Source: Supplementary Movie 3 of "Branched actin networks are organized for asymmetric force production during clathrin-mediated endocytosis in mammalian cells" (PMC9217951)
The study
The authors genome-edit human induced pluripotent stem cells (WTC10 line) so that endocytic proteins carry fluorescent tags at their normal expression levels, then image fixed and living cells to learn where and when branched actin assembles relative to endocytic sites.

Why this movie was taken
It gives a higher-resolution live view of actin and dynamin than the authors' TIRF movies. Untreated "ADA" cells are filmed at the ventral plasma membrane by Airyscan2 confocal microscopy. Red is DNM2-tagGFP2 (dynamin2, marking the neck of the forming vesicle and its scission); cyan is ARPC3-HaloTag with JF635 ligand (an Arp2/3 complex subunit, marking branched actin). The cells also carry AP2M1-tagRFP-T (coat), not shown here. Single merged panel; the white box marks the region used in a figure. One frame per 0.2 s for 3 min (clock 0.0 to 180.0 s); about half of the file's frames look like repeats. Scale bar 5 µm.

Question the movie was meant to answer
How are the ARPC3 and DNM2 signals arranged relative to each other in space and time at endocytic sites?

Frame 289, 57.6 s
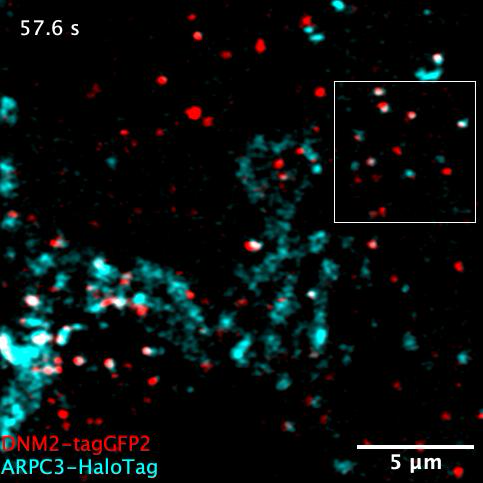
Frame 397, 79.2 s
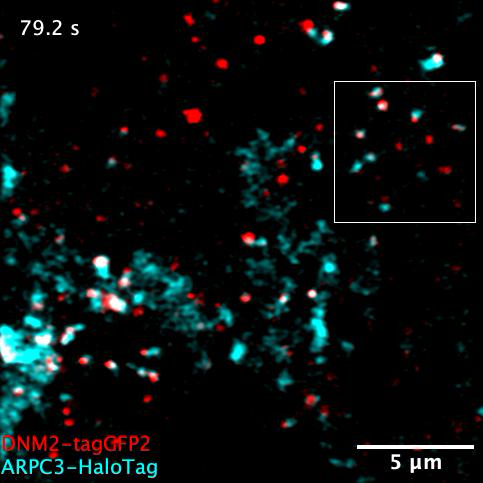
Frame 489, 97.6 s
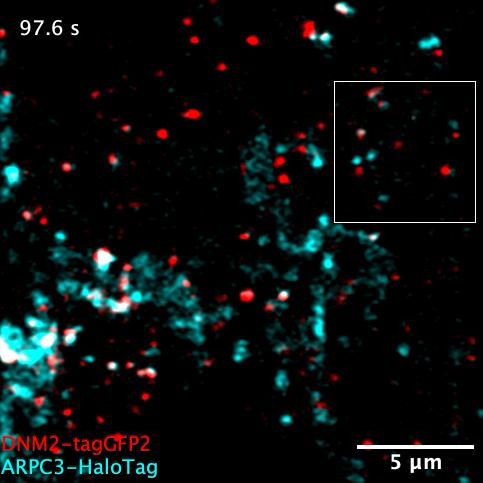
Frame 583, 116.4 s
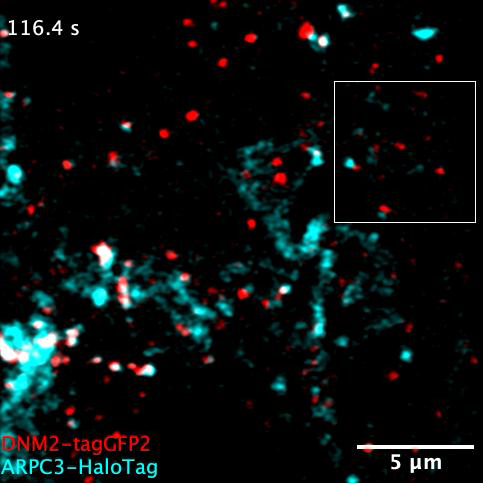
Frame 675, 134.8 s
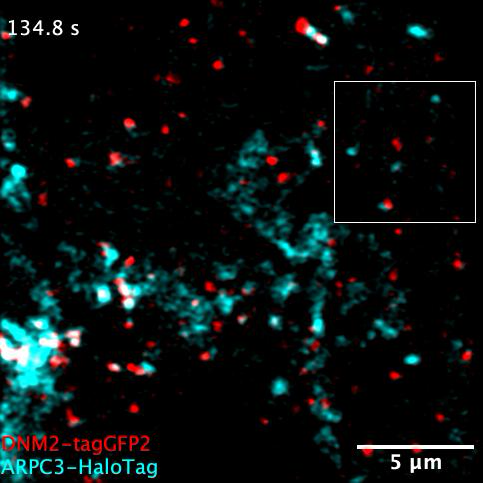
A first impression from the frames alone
A comet-like DNM2/ARPC3 body creeps away from its ARPC3 tail, with DNM2 on the leading rim. Seen: from about 61 s a bright mixed head has an ARPC3 tail on the network side. Over about 70 s the head moves roughly 0.5-0.8 µm away from the tail (about 10 nm/s), while the neighbouring DNM2 row below the network does not shift in that direction. DNM2 forms a rim at the front (about 103-118 s) and ends as a small cap with ARPC3 behind it (about 134-139 s). The notes called this site long-lived and one-sided but did not describe sustained directed movement. Established: one-sided Arp2/3 networks can propel membranes. Inference: one-sided actin may be pushing a persistent dynamin-bearing invagination or tubule along the membrane without prompt scission.

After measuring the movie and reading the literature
Dynamin patch shifts away from its actin side
One long-lived patch of the membrane-cutting protein dynamin shifted about 0.6-0.7 µm away from its actin-rich side, front first and rear later, but only 9 of 22 other moving patches in the same cell clearly moved away from their actin and 7 moved toward it, so pushing by actin is not shown.

What counts against the claim comes first. If branched actin generally pushed long-lived dynamin patches, they should move away from the side carrying ARPC3. Among 23 ARPC3-positive objects that moved more than 250 nm, including the flagged one, 10 moved away and 7 toward, mean cosine 0.07, p 0.32. Without the flagged site it is 9 of 22. A second tracker was also null, but it lost the flagged site and so lacks a positive control. Movie 2 showed no bias in 14 objects, a weak test. AP2, unsaturated data and CK-666 movies of this kind are not available, so cause and identity stay untested.

What is seen, at 1 site in 1 movie, is real. Between 61.6 and 103 s the DNM2 front advances 0.72-0.74 µm, the same at four thresholds. A symmetric brightening control gives only about 0.06 µm, and stage drift is nil. DNM2 forms bumps on the leading edge at 98-118 s and a small cap ahead of ARPC3 at 133-139 s, which then breaks up.

The first description needs correction. The movement is not a steady creep: the front speeds up (about 7, 15, 44 nm/s), then stops. The rear lags, 0.2-0.3 µm forward at 112-117 s, then catches up to 0.57 µm by 132 s. The ARPC3 patch travels too, front 0.69 and rear 0.48 µm, so the head does not simply leave a fixed tail. DNM2 objects below moved the opposite way, but two on the right moved the same way by 0.48 µm, so a regional contribution is possible.

My preferred reading, about 50% and inferred, is a plaque, cluster or persistent invagination adding dynamin-bearing area in front and later losing its rear. The net displacement of all edges speaks against pure addition and keeps actin pushing of one body at about 30%. A large one-sided site near the top edge kept its actin from about 65 to 180 s with little movement away from it.

The paper already shows ARPC3 on one side of DNM2 (Fig. 3) and straighter lateral movement of ARPC3-positive discrete sites, and itself proposes a lateral directional push (Fig. 5). It left plaques and splitting sites out of the analysis; one plaque and one splitting site appear in Supplementary Fig. 2. Lateral comet tails at coated structures are known from electron microscopy. What remains is one unplotted example of a known kind, of modest interest.

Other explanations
1. Branched actin pushes a persistent dynamin-bearing invagination or tubule along the membrane (about 30%). For: net displacement of all edges, direction roughly opposite ARPC3 (cosine 0.71), DNM2 in front. Against: of 23 ARPC3+ objects moving more than 250 nm, including this one, 10 away and 7 toward, mean cosine +0.07, p 0.32; without this site 9 of 22 away. Dropping tracks with position jumps over 250 nm and this site leaves, by hand count from the listed rows, 16 objects: 6 away, 5 toward. A second tracker was null (-0.01, p 0.88, 68 tracks) but lost the flagged site at 77 s, so it lacks a positive control. The large one-sided site near the top edge (x 305) kept ARPC3 on one side from about 65 to 180 s and moved 0.30 µm with cosine only 0.18.
2. Regional membrane or cortex flow (about 15%, perhaps contributing). For: right-hand neighbours and ARPC3 texture move the same way. Against: objects just below and to the left move the other way.
3. Artefact: drift, blooming, misregistration (about 5%). Against: drift nil; gain control gives only 0.06 µm; bead alignment and line-sequential acquisition stated in Methods.

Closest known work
Nearest: PMC9217951 (opened; source). Same cells, one-sided actin and proposed lateral push at discrete sites. Left as new: only one worked example at a long-lived, larger site with front-first, rear-later displacement, without proof of cause.
PMC9576739 (opened): EM of branched actin at clathrin edges, lateral comet tails, barbed ends toward the structure, actin dividing flat lattices. In the passages read, no sub-micron lateral track of a dynamin body.
PMC4358339 (opened): actin comets propel clathrin-coated vesicles in OCRL-deficient cells; detached vesicles in a disease setting.
PMC12956820 (opened): related hiPSC lines; Myo1E+ sites are longer lived and move less; displacement measured, not direction relative to actin in the passages read.
PMC5511353: abstract only. PMC545926 could not be opened.

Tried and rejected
Intensity-peak tracking of the head: abandoned because of clipping. My first reading of a nearly fixed rear came from image rows; along the true axis the rear moves 0.2-0.3 µm by 112-117 s and 0.57 µm by 132 s, so that claim was narrowed. Window-based direction test: null, but site cosine -0.26 and site lost at 77 s, so it fails its positive control. Segmentation test recovers the site; its 'all' row is NaN and its p of 0 discarded; some tracks have merge jumps. Movie 2 nm values discarded. Symmetric brightening and drift rejected.

